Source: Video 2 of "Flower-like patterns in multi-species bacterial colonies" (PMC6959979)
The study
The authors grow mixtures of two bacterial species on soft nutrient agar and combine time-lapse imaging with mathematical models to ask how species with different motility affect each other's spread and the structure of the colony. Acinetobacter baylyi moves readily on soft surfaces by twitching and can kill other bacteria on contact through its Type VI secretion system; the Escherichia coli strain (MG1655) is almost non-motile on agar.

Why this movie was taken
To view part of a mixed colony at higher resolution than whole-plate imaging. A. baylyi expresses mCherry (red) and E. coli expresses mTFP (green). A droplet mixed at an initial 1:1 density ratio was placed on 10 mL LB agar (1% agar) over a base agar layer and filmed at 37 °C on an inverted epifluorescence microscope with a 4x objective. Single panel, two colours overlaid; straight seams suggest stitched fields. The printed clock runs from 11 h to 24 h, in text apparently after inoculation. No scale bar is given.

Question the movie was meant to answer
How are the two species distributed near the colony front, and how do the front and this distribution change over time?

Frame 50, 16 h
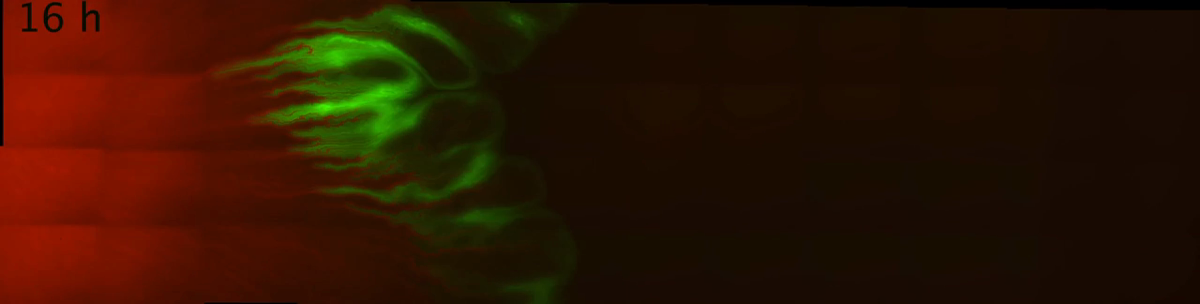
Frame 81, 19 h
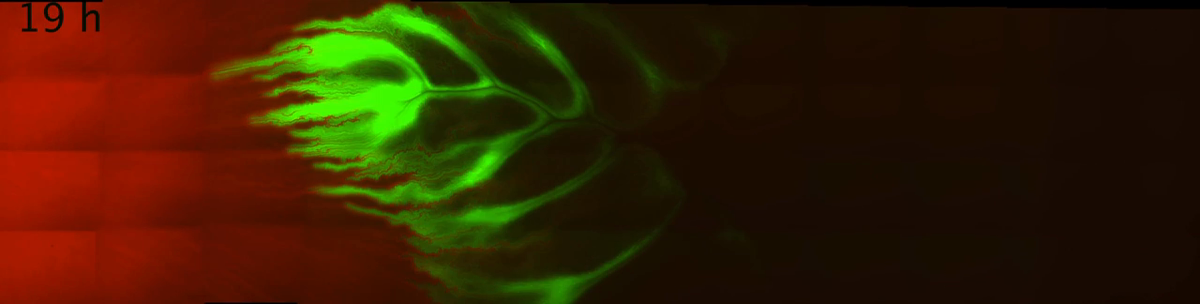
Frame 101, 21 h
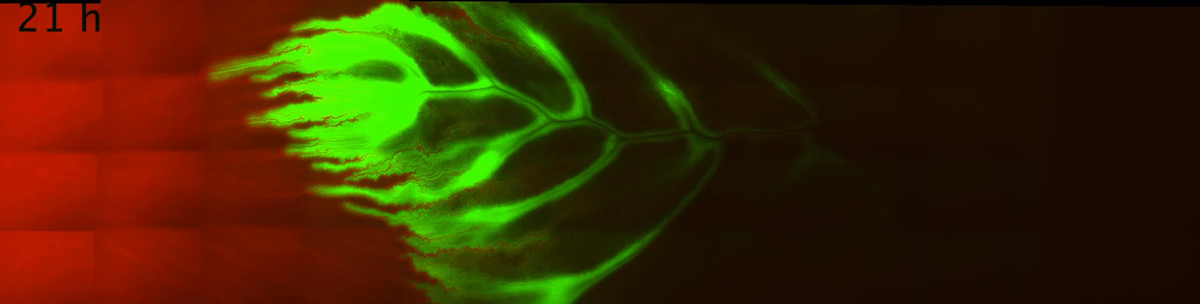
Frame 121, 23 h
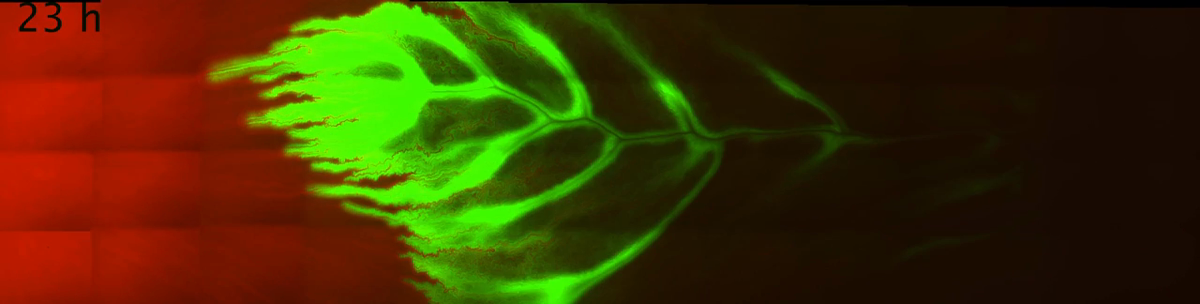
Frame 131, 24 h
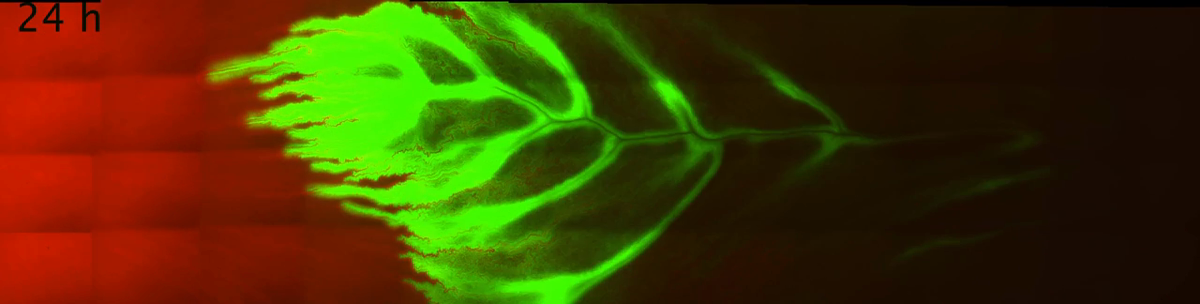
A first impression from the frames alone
A dark line splits the seam and forks at its root, tracing the old stalled edge. Seen: from about 17 h a thin line, low in both mTFP and mCherry, runs along the middle of the seam. At its inner end it does not stop at the junction but splits into curved creases inside the dense E. coli patch (clearest at 17-19 h). These creases roughly follow the free edge of the stalled front at 14-16 h, and saturation then hides them inward first. Inference: the line is a suture where three once-free margins met (two flanking lobes and the stalled edge) and did not fuse for hours. It could be a groove, a strip of bare agar, a ridge of extracellular material, or dead or non-fluorescent cells. If it is a groove, colony topography stores the history of the front.

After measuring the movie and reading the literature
Dim seam marks where colony folds closed up
In one filmed colony, where two lobes closed on each other, a thin dim line stayed between their bright E. coli rims for about six hours, and its inner end forked roughly where the gap had been.

The tests that would settle what the line is (surface height, stains, two-colour E. coli) cannot be run on this movie, and the one that could, matching the fork to earlier front edges, came out weak: 1 of 9 comparisons fell below P 0.05, uncorrected. The claim is therefore narrow.

As motile A. baylyi pushes a rim of sluggish E. coli outward, lobes advance and E. coli-rich notches lag. In this colony, open background separates two lobes at 14-15 h. At 16 h a narrow dim line lies between two bright rims, and in the first segment it remains as a 17-41% dip until 22 h before saturation hides it. Three of four segments of this one seam gave a clean dip; the fourth could not be traced. The movie contains only 14 hourly images. The line is also in the paper's separate mTFP panel.

The root forks at 17-18 h into an upper arm and a lower arm that splits again. In three of three arms the outer end was background at 14 h and filled later, while the inner end already lay within the colony. The stem and main lower arm lie within about 2 px of the latest-filled ridge, the upper arm only marginally, and the second lower arm not at all. These differences are no larger than the hourly sampling. The fork is better read as roughly the closing notch than as one frozen edge; its inner ends may be older streaks.

Four of four traced side branches show no dip, which favours a collision suture, but some traces wander, two of the four also filled late, and the base of one side branch appears to carry a dark streak in the published panel.

The full pattern was seen in none of three other movies opened. Video 6 has related dark pockets between lobes but its central seam is dark in one of four rows; Video 1 is too coarse; the simulation in Video 5 shows single bright seams.

The filling and mechanism are untested. Green in the line rises nearly with the rims, so a slit lit by scatter, a filling groove and dim material all fit; mCherry shows no separate midline.

The source paper is the nearest known work: its front folds onto itself, and its model forms static double layers. What is left is a measured description of a feature already visible in its supplement. Dark E. coli channels and low-density colony borders are related but arise differently.

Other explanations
1) Optical or display artefact (about 5%). Against: the line curves with the seam, precedes saturation and is in the paper's separate mTFP panel. For: width near the resolution limit, compressed video. 2) Inner arms are E. coli-poor streaks between older fingers, not the old edge (about 40% for the inner ends, lowB especially). For: they lie behind the 14 h edge, lowB lacks a late ridge, null mostly not significant. Against: junction ends were background at 14 h in 3 of 3 arms. 3) Matrix, dead or non-fluorescent cells filling the suture (about 20%, untested). For: protein-filled dark channels in E. coli colonies. 4) Inhibition between approaching fronts (about 5-10%, untested). For: low-density borders between same-strain colonies. Against: rims close to about 0.15 mm and keep brightening. 5) A. baylyi filling the line (under 5%). Against: mCherry is low across the whole branch.

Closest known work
Nearest: PMC6959979 (source; opened by keyword): folding, collision and static double layers in its model, and the line visible in Fig 2-supp 1. What is left as new: only pointing out and measuring the midline and its fork in one colony. PMC7490401 (opened by keyword): about 10 um dark, protein-filled channels in E. coli macro-colonies; differ as arising during growth of a colony rather than shown at closing folds. PMC10978900 (opened by keyword): low-density borders between same-strain swimming colonies; separate colonies, inhibitor proposed. PMC5996272, PMC6627406 (abstracts only): boundaries between incompatible Myxococcus strains.

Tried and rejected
Contour matching of arms: threshold-dependent, 1 of 9 P values under 0.05. Mid-gap prediction (median error 3 px, 45 columns): set aside, as choosing the minimum nearest the midpoint biases it; individual errors reach 8 px. Automatic paths for stem2 and stem4 left the line, giving zero dips and no usable arrival profile; stem2 in a check fails the same way (only 0.35-0.55 of points dip at 18-24 h). Side-branch traces partly wander, and the 'low2' straight cut missed. Arrival time alone: rejected as specific evidence, because side branches up1 (15.2 against 14.2/14.7 h) and up2 (17.4 against 16.8/17.2 h) are late ridges without dips. Video 6 pockets as bare agar: unproven, centres rise from 17-24 to 43-48 while surroundings reach 80-107. Video 6 central seam: dark middle in 1 of 4 rows. Registration gave a shift of about 2 px at 12-13 h and 1 px at 13-14 h, within 0.7 px later; not corrected.

